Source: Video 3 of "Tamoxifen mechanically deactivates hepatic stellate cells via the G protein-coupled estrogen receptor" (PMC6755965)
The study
The authors treat cultured, activated primary human hepatic stellate cells (fibroblast-like liver cells involved in fibrosis) with tamoxifen and test what this does to their mechanical behaviour, and which estrogen receptor is involved: the nuclear receptors (ER) or the G protein-coupled receptor (GPER).

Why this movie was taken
It is one of a set on durotaxis, meaning migration towards stiffer ground. Cells are filmed on a polyacrylamide gel with soft and stiff regions. Here they had 10 days of tamoxifen (4-hydroxytamoxifen, 5 µM) together with the ER antagonist ICI182780 (1 µM). Companion movies show control, tamoxifen alone, and tamoxifen plus a GPER antagonist. Single greyscale panel that looks like transmitted light; no fluorescent marker is mentioned. The bar below has an arrow pointing left, from soft (right) to stiff (left). The printed clock runs from 00:00 to 04:45, read as hours:minutes (about 15 min per frame over 20 frames). No scale bar is visible.

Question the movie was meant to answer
Does a cell given tamoxifen plus the ER antagonist change position on the stiffness gradient, and if so in which direction and how far?

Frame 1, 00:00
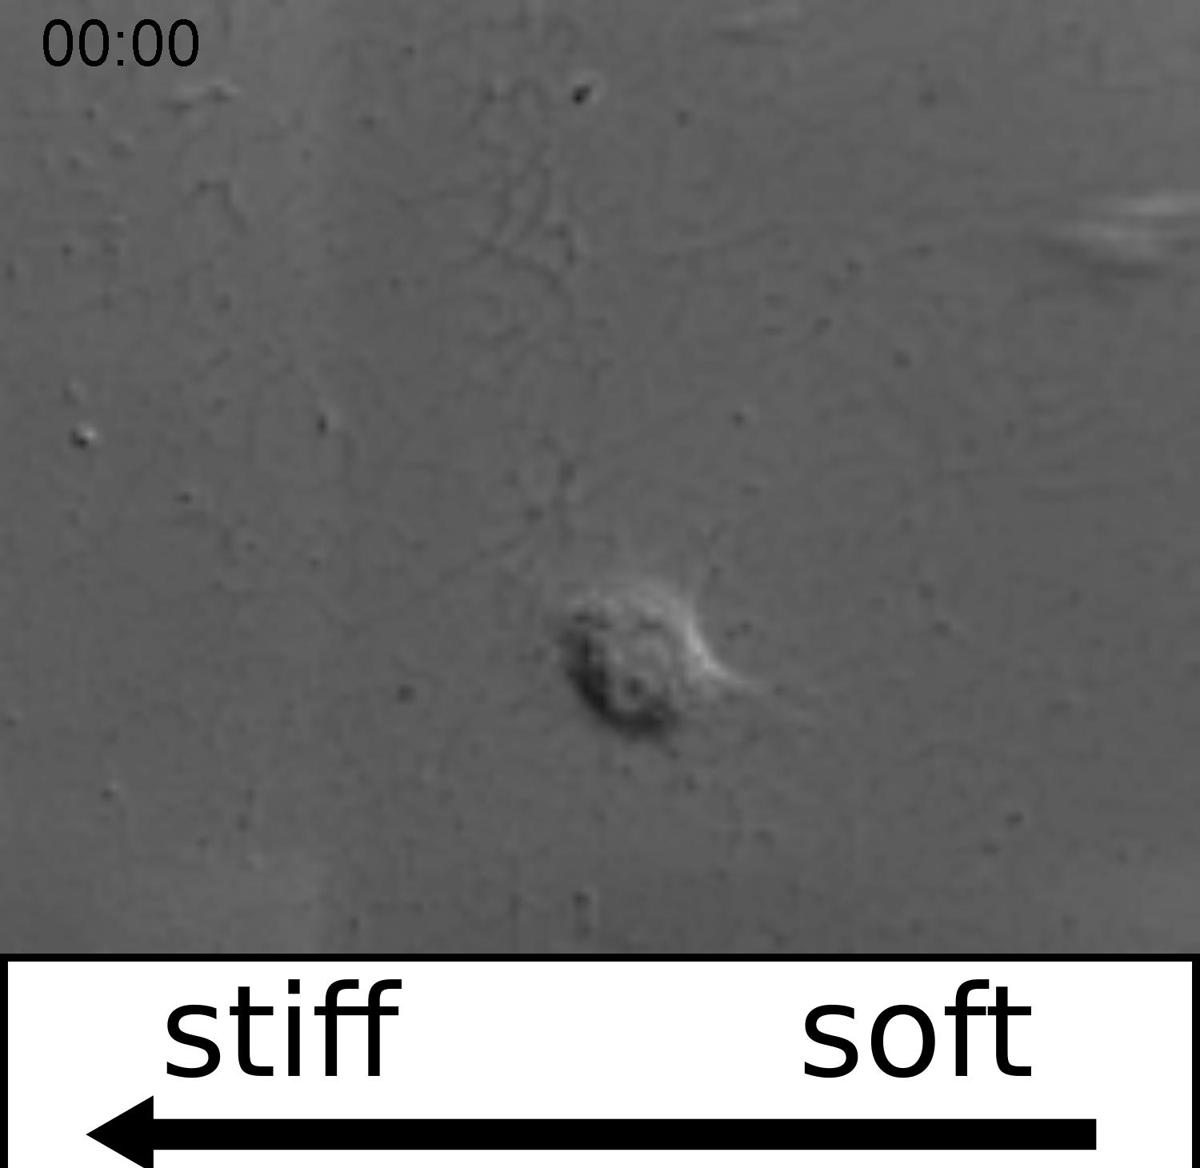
A single activated hepatic stellate cell sits on a polyacrylamide gel between softer and stiffer ground, with contrast coming only from its thickness and refractive index. In other work, such myofibroblast-like cells contract actomyosin stress fibres against integrin adhesions. Stiffer gel yields less under each pull, so adhesions there tend to carry more force and strengthen, and the cell advances that way. RhoA and myosin II set how hard it pulls, so a drug that lowers contractility should blunt durotaxis. In pancreatic stellate cells, tamoxifen lowers active RhoA and myosin phosphorylation (PMC6322386).

Tamoxifen can act through nuclear ER or through GPER. With ER blocked by ICI182780, any remaining tamoxifen effect would argue against a need for ER. One complication is that ICI182780 is itself reported to activate GPER (PMC3863501), so the two drugs could reinforce each other there.

At 00:00 the cell is compact and thick, with a rounded body rather than the broad, flat spread typical of activated stellate cells on rigid ground, which would fit weak traction, although soft gel alone could produce it. It is already asymmetric: a tapered process extends toward the soft side, with a concave, taut-looking margin above it, while the blunt body faces the stiff side. The process could be a trailing tail or an exploratory protrusion, and one frame cannot show which. A smeared streak at the soft edge of the field has no cell outline and is probably material drifting in the medium, so the cell appears to be alone.

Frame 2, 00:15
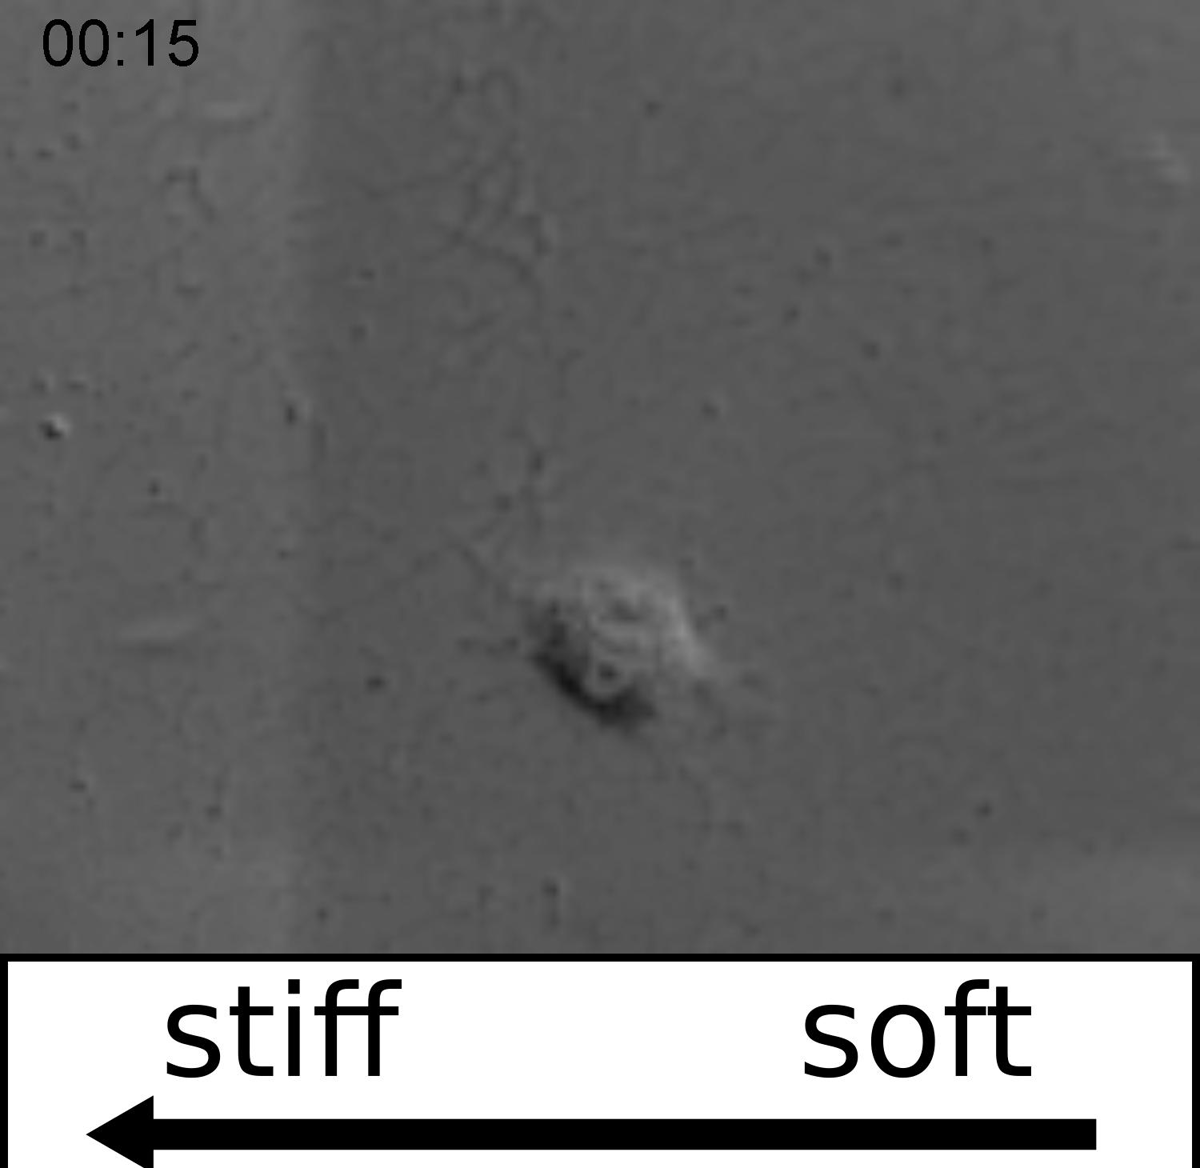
The stellate cell is remodelling its soft-facing side without moving its body along the gradient. It lies nearer the stiff side of the field at 00:15, but marks fixed in the gel have shifted by about the same amount, so this is stage drift rather than migration.

Measured against the gel, the tapered process has shortened, while the concave margin beside it has filled outward by roughly a twentieth of the cell's length. The stiff-facing margin has not moved. The cell is probably giving up the distant hold of the process and letting tension along that flank relax, so cytoplasm fills the hollow. That favours the process being a tail under tension, though an exploratory protrusion folding back into the body would look similar.

A fine line leads away from the upper stiff-facing corner. It is sharper than at 00:00 but was already faintly in the same place, so it is not a newly extended projection; it may be a thin process or the edge of a very thin lamella. The body remains thick, with no broad lamellipodium on the stiff side. The streak at the soft edge has largely gone within 15 minutes, as expected of drifting material.

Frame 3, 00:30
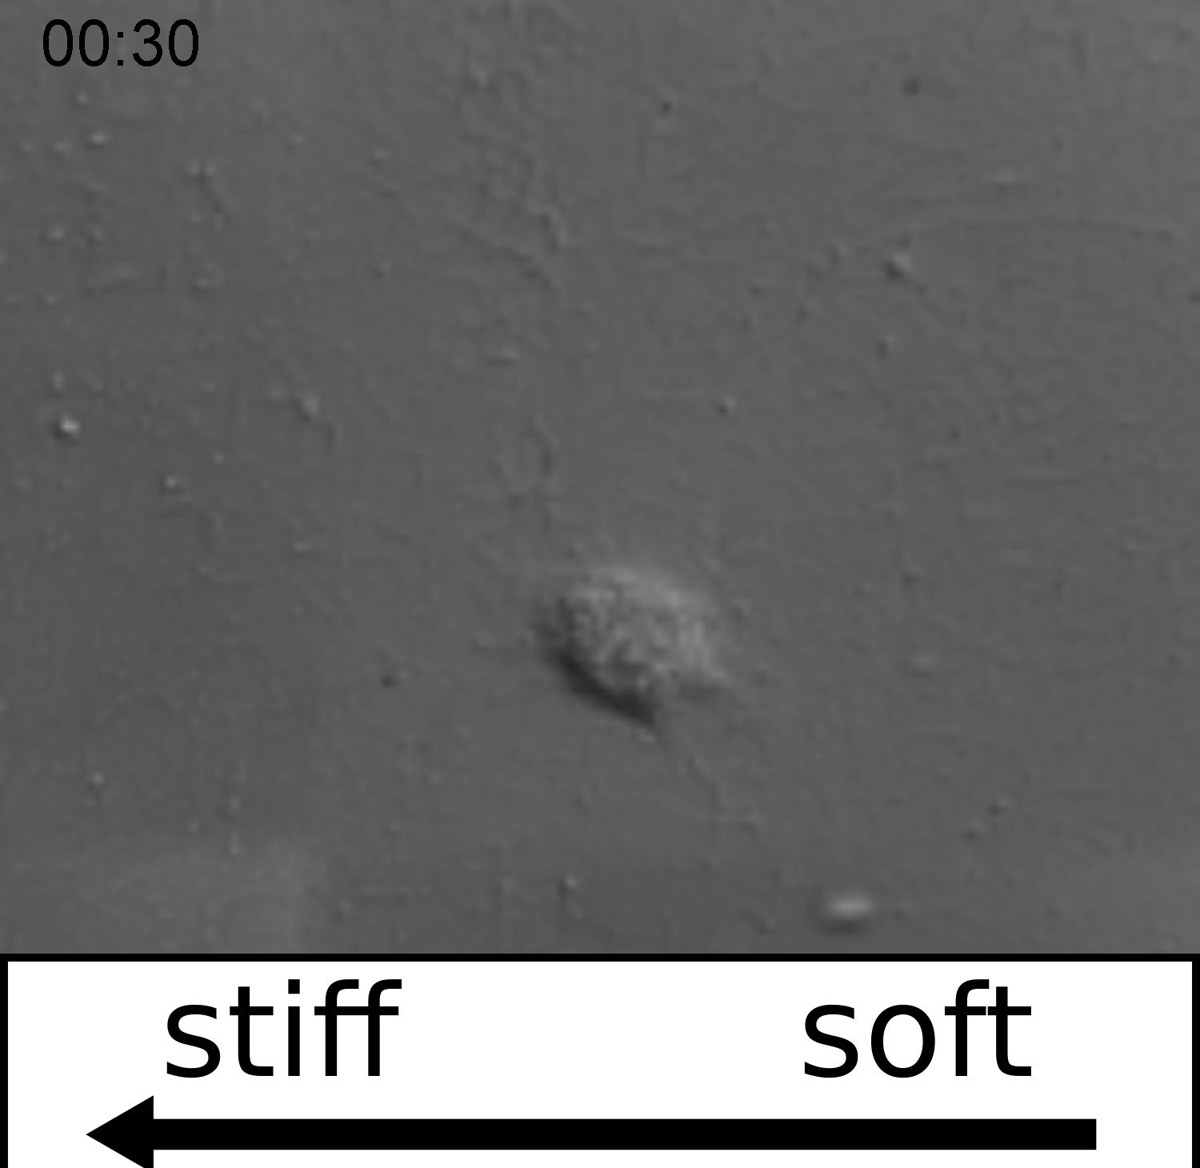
The stellate cell holds its place on the stiff side while its soft-facing margin fills out further. Its body shifts slightly toward the soft side between 00:15 and 00:30, but fixed marks in the gel shift by about the same amount. Against those marks the stiff-facing edge has not moved, whereas the soft-facing margin lies a little farther out, by somewhat under a tenth of the cell's length. The cell is thus spreading slightly the wrong way for durotaxis rather than stepping forward. Probably its adhesions at the stiff end hold without pulling the rest of the body after them. That would fit low contractility persisting despite ER blockade, but half an hour of one cell cannot separate this from a normal pause.

The focal plane has changed, since gel marks switch from dark to bright, so part of the apparent spreading and the cell's granular look may be optical. The fine line at the stiff-facing corner is fainter but still lies in the same place on the gel, so it persists and has neither grown nor withdrawn.

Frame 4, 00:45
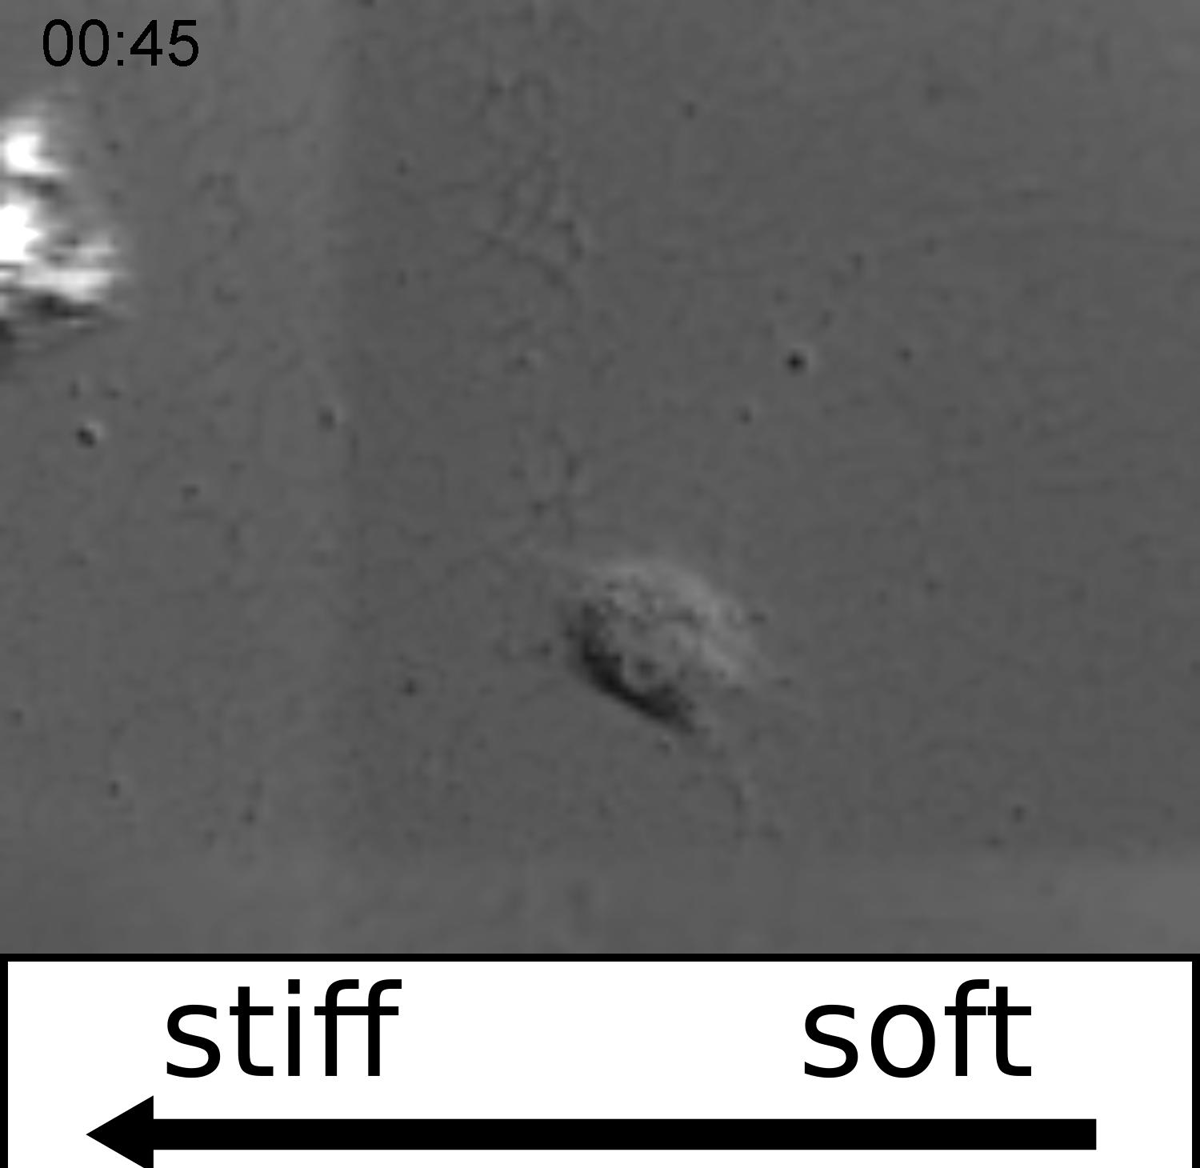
The stellate cell still makes no headway toward stiffer gel; what it has done is spread on its soft side. Its body lies nearer the soft side than at 00:30, but the gel marks have shifted almost as far. Against them the stiff-facing edge stays in place, while the soft-facing margin, formerly hollow beside the tapered process, is now full and convex. The focal plane is back close to that of 00:15, and compared with that time the soft margin is about a tenth of a cell length farther out, so the spreading is real. The lower corner lengthens as well. The cell probably keeps its adhesions, adds a little contact area on the soft side and absorbs the old process, instead of pulling itself forward. That is the opposite of what a strong stiffness bias would give, and no broad lamellipodium leads toward the stiff side.

A very refractile, ragged body has entered at the stiff edge. Drift is too small to have brought it in, and it would have had to cross about half a cell length or more in 15 minutes, fast for a crawling stellate cell. It is more likely a rounded, loosely attached or dying cell, or debris carried by the medium, and says nothing about durotaxis.

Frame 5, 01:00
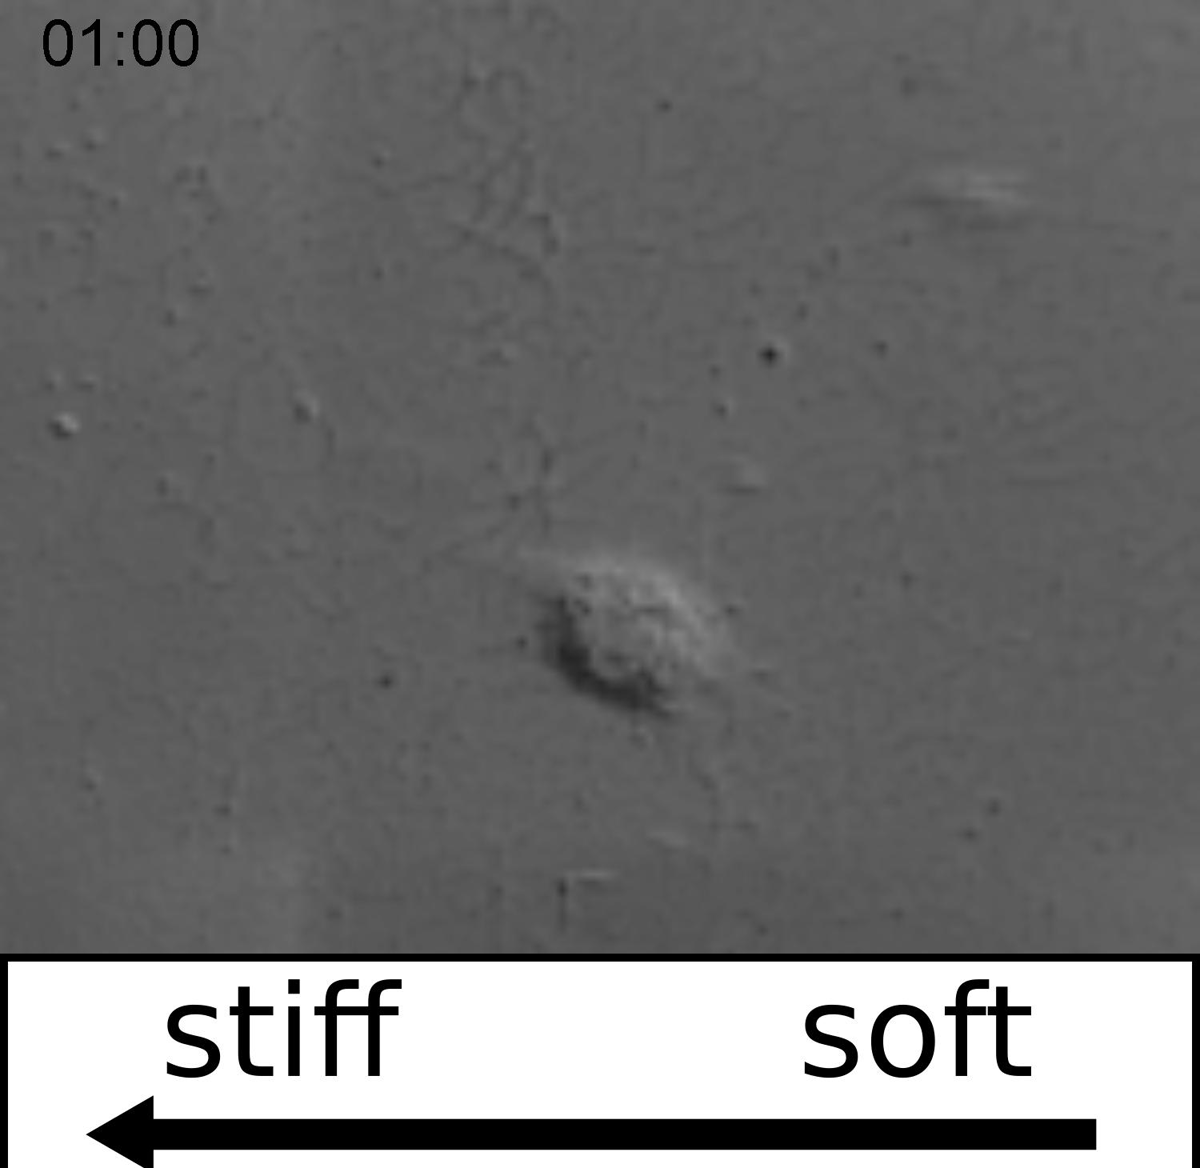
The stellate cell remains anchored and keeps the ground it gained on its soft side: between 00:45 and 01:00 it shifts toward the stiff side, but the gel marks shift almost equally. Its stiff-facing edge has made no measurable durotactic progress over the first hour. The soft-facing margin still lies about a sixth of a cell length farther out than at 00:00, so the early spreading has lasted, though it has not gone further. The body is thick and granular, with short pointed corners and no broad lamellipodium at either end. Probably its adhesions turn over without one end winning the pull, as expected if actomyosin traction is low. A resting but fully contractile cell could look the same, and this movie does not measure force.

The refractile body at the stiff edge has gone within 15 minutes, leaving the neighbouring gel marks in place. This strengthens the reading that it was a loose cell or debris in the medium rather than a spread, migrating cell. Smeared streaks elsewhere, like the one at the soft edge at 00:00, are probably drifting material too.

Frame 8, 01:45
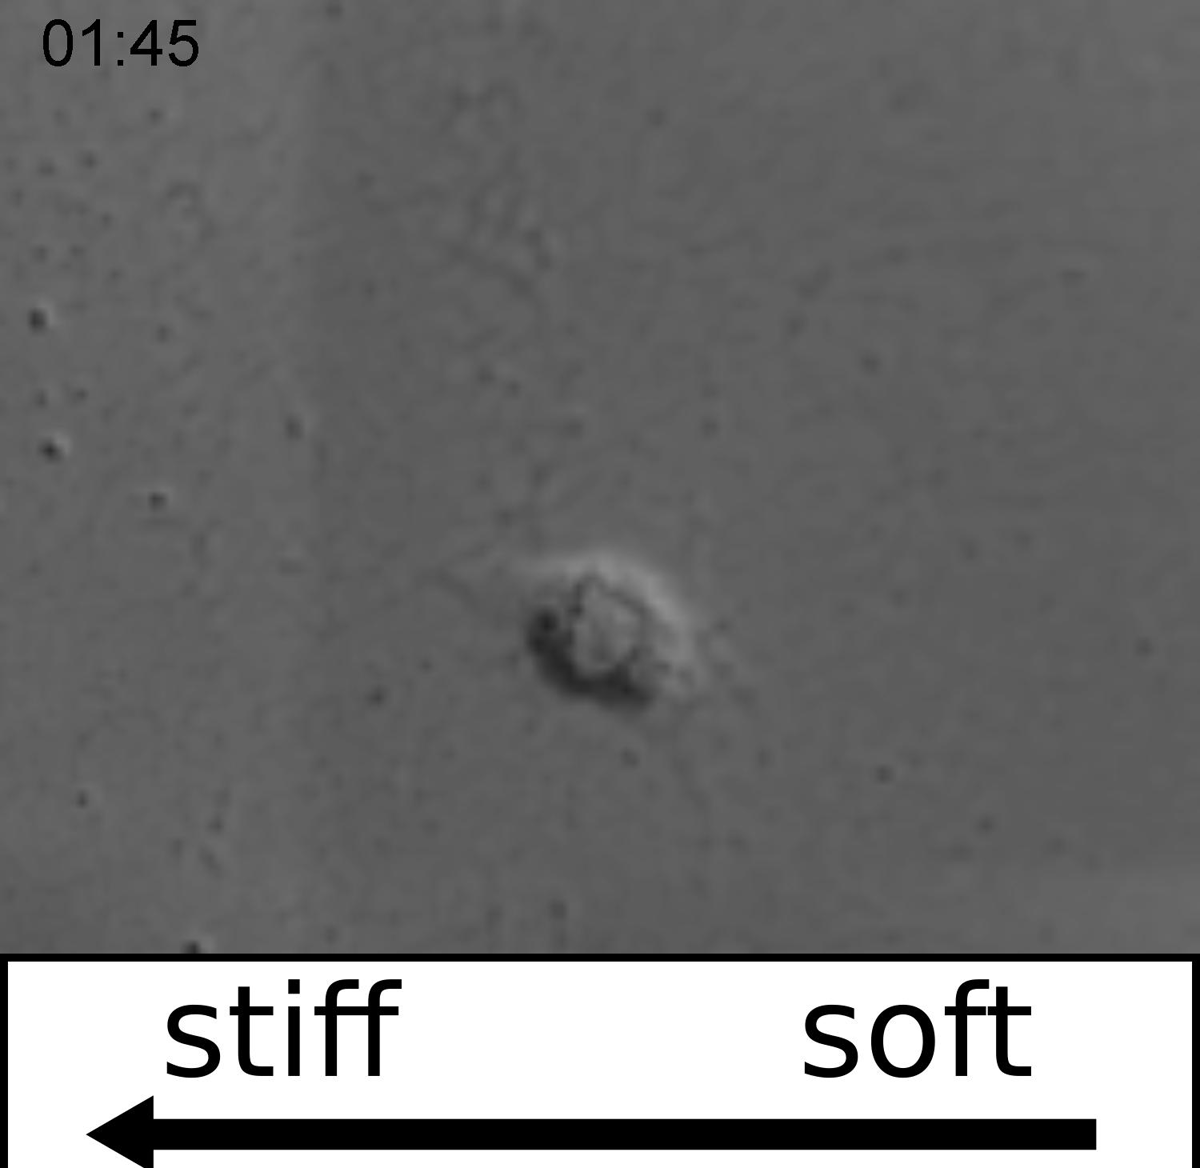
The stellate cell draws itself into a more compact, rounded shape: it keeps its elongated outline through 01:30, then by 01:45 its soft-facing corner has blunted and pulled in. Measured against the gel marks, the soft-facing edge has retreated by roughly a tenth of the cell's length, while the stiff-facing edge has advanced by only a few percent. The larger movement is across the gradient, where the whole body shifts by about a tenth of its length, mostly after 01:30. The cell has probably released adhesions at its soft, lower end and let residual cortical tension round it up toward the side still held. Because most of this shift is at right angles to the gradient, it looks like relocation after release rather than durotaxis.

The fine line beyond the stiff-facing corner is not fixed to the gel. Since 00:45 it has swept sideways by up to a tenth of a cell length while nearby marks stayed still, so it is probably part of the cell: a thin process or the faint edge of a very thin lamella. No thick, broad lamellipodium appears there.

A rounded, clearer area now stands out within the body, probably the nucleus or a vacuole, although changed focus may exaggerate both it and the rounding.

